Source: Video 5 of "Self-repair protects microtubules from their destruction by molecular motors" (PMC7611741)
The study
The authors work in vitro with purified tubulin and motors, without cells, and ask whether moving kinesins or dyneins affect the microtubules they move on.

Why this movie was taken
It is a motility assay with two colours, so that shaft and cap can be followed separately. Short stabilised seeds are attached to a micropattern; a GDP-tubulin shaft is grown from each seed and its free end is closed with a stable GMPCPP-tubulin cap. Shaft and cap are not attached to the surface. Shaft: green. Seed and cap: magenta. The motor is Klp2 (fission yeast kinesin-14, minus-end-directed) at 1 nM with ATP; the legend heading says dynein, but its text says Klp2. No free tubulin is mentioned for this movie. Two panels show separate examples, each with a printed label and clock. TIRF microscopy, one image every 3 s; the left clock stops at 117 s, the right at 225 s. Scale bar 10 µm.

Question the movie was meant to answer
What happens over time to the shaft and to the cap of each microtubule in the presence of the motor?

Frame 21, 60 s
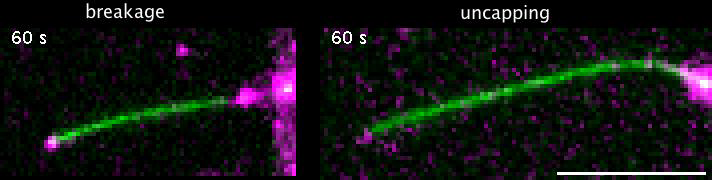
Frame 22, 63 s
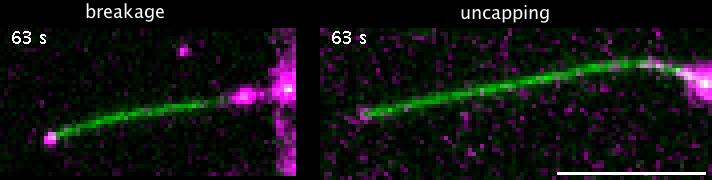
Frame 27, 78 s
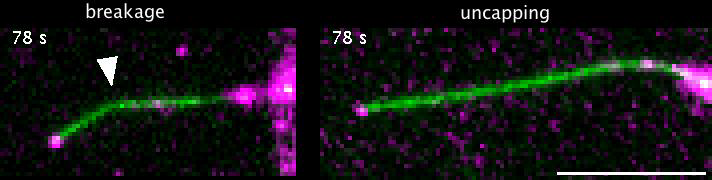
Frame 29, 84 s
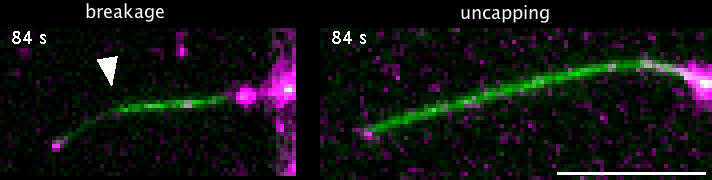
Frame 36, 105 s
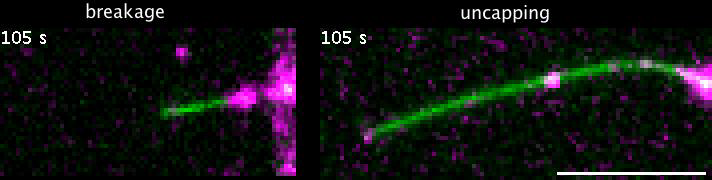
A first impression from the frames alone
The severed segment loses shaft label along its length but keeps its cap at full distance. Seen: the whole segment dims by 84 s while the cap remains visible, and at 90-99 s the cap lies about 5 µm from the stump. The stump end has meanwhile retreated roughly 1 µm from the hinge, so the cap-to-stump distance is slightly longer than the original cap-to-hinge distance (about 4.5 µm). Inference: the gap is probably spanned by something too thin to see, such as a few protofilaments, and the segment may have opened into a sheet or thinned along its length instead of shrinking from an end. A segment arched out of the TIRF field could also look dim, but that does not readily explain the extra distance.

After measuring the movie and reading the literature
Broken microtubule tip dims, then probably drifts away
In the one microtubule seen to snap here, the outer piece dimmed evenly in a single image, but its cap dimmed too, vanished and came back elsewhere, so the piece more likely floated off while breaking down than hung on by a thin thread, although this movie cannot settle it.

The test that would decide this, lifting against loss of material, cannot be run here: there is no second imaging mode and no raw data. What follows is one event of one.

A capped microtubule bends sharply at 78-81 s in the presence of Klp2 and breaks. The first reader saw the outer piece fade along its whole length with its cap kept at full distance, and proposed a thin protofilament link.

Seen. The fading is real, in one frame. At 84 s the outer 4.5 µm holds about 0.3 of its shaft label, almost evenly, while the stump is unchanged. The cap is not unchanged: it has at most about half its earlier red signal and 0.46 of its green. At 87 s no cap is found in the panel; at 90 s a cap-like spot appears about 2 µm away with a short green tail, and from 96 s it is cut by the panel edge. Its distance from the stump, 4.9-5.1 µm, is as reported, but two of four values are lower limits.

Inferred. A piece that dims in two colours, disappears and returns displaced has most simply come loose and moved in depth or out of view, while shrinking from its inner end (0.65). The extra distance then needs only a free cap and a stump shortened by 1 µm. In Video 4, 0 of 6 followed pieces dimmed to such a level at kept length; they shortened from their ends, with label per length falling modestly, and in one short piece by almost half. Some stayed near their origin across an open gap. Video 7 has one piece that shortens with its cap kept, too noisy to count.

Against my reading. The shaft loses more than the cap, so lifting alone is insufficient. A faint signal, 2-4% of intact, lies between cap and stump at 90-99 s. In the main window it exceeds early, late and rotated controls, but the two sub-windows disagree. At 87 s the old segment line is likewise the brightest of 11 directions, weakly. A link is therefore neither shown nor excluded, and I now call the interpretation undecided rather than unsupported. The label 'artefact' marks the likeliest cause, TIRF depth and cropping, not a proved one.

In print. Figure 2H shows this event but omits 84 and 87 s; no link is visible at 96 s. The text reports only local dimming before breaks. Lengthwise splitting into half-intensity bundles is known for taxol microtubules (PMC5175155). What remains is one unexplained dim frame.

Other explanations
(1) Thinning or opening along the whole segment at 84 s: 0.17. For: flat 0.3 level, shaft loses more than cap, possible low bin by the hinge at 81 s. Against: the stable cap dims too; 0 of 6 pieces in Video 4 do it; one frame.
(2) A partial wall or few protofilaments linking cap and stump at 87-99 s: 0.12. For: in the main window the gap signal beats all 120 late-frame arrangements (max 10.08; drawn from only 5 frames), early frames (p 0.0006) and all 12 rotated lines. Against: two sub-windows disagree (0.20-0.45: early p 0.18; 0.40-0.62: 10.9 against late 9.9, max 12.4), no correction for several windows, remnant tail or stump glow may spill in; a flat in-plane protofilament would give about 8%, though a lifted one would give less; no cap seen at 87 s. A stump stall needs no link: the uncapped right microtubule also shrinks slowly before fast loss (1 of 1, by eye; automatic tracking failed).
(3) The 90-102 s spot is unrelated debris: 0.05.
(4) Bleaching, focus or display change: 0.01; the stump keeps its brightness.

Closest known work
Nearest known kind: PMC5175155 (VanDelinder 2016, opened): kinesin-1 splits taxol microtubules lengthwise in gliding assays into protofilament bundles of 50 +/- 14% intensity. Same kind as the proposed thinning; differs in stabilised lattice, surface-bound motors and curved halves seen separately.
PMC7611741 (source, opened): same event plotted as breakage; local dimming only.
PMC13159159 (opened at passages): kinesin buckling breaks microtubules suddenly, without kinked intermediates; here a hinge is seen at 78-81 s.
PMC13345139 (opened at passages): breakage and repair with CLASP2; no fragment thinning in the passages read.
PMC5522458 (abstract only): protofilament splitting at gliding leading ends.
Left as new: only one frame of whole-length dimming on an unstabilised GDP segment with cap, of unproved cause.

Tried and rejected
Bleaching or gain change: excluded by stump ratio. Debris instead of cap: no equal spot in other frames, not excluded. Link test: corrected from my first report, which said it failed the late-frame control; it passes that in the main window and fails it in one of two sub-windows, so it is undecided. Constant density in Video 4: corrected from 'nearly constant'; labels per length fell 5-24% in the two pieces first quoted (302 to 286; 332 to 251 over the track), and 452 to 254 in a third, mostly when under 24 px long; none fell to 0.3 at kept length. One Video 4 microtubule (top left) vanished whole between two frames and was not scored. Right-panel tip tracking was spoiled by the arrow. Video 7: at 366 s the piece looks dim by eye, the profile does not show a clear drop but is noisy. Diffusion was not fitted.

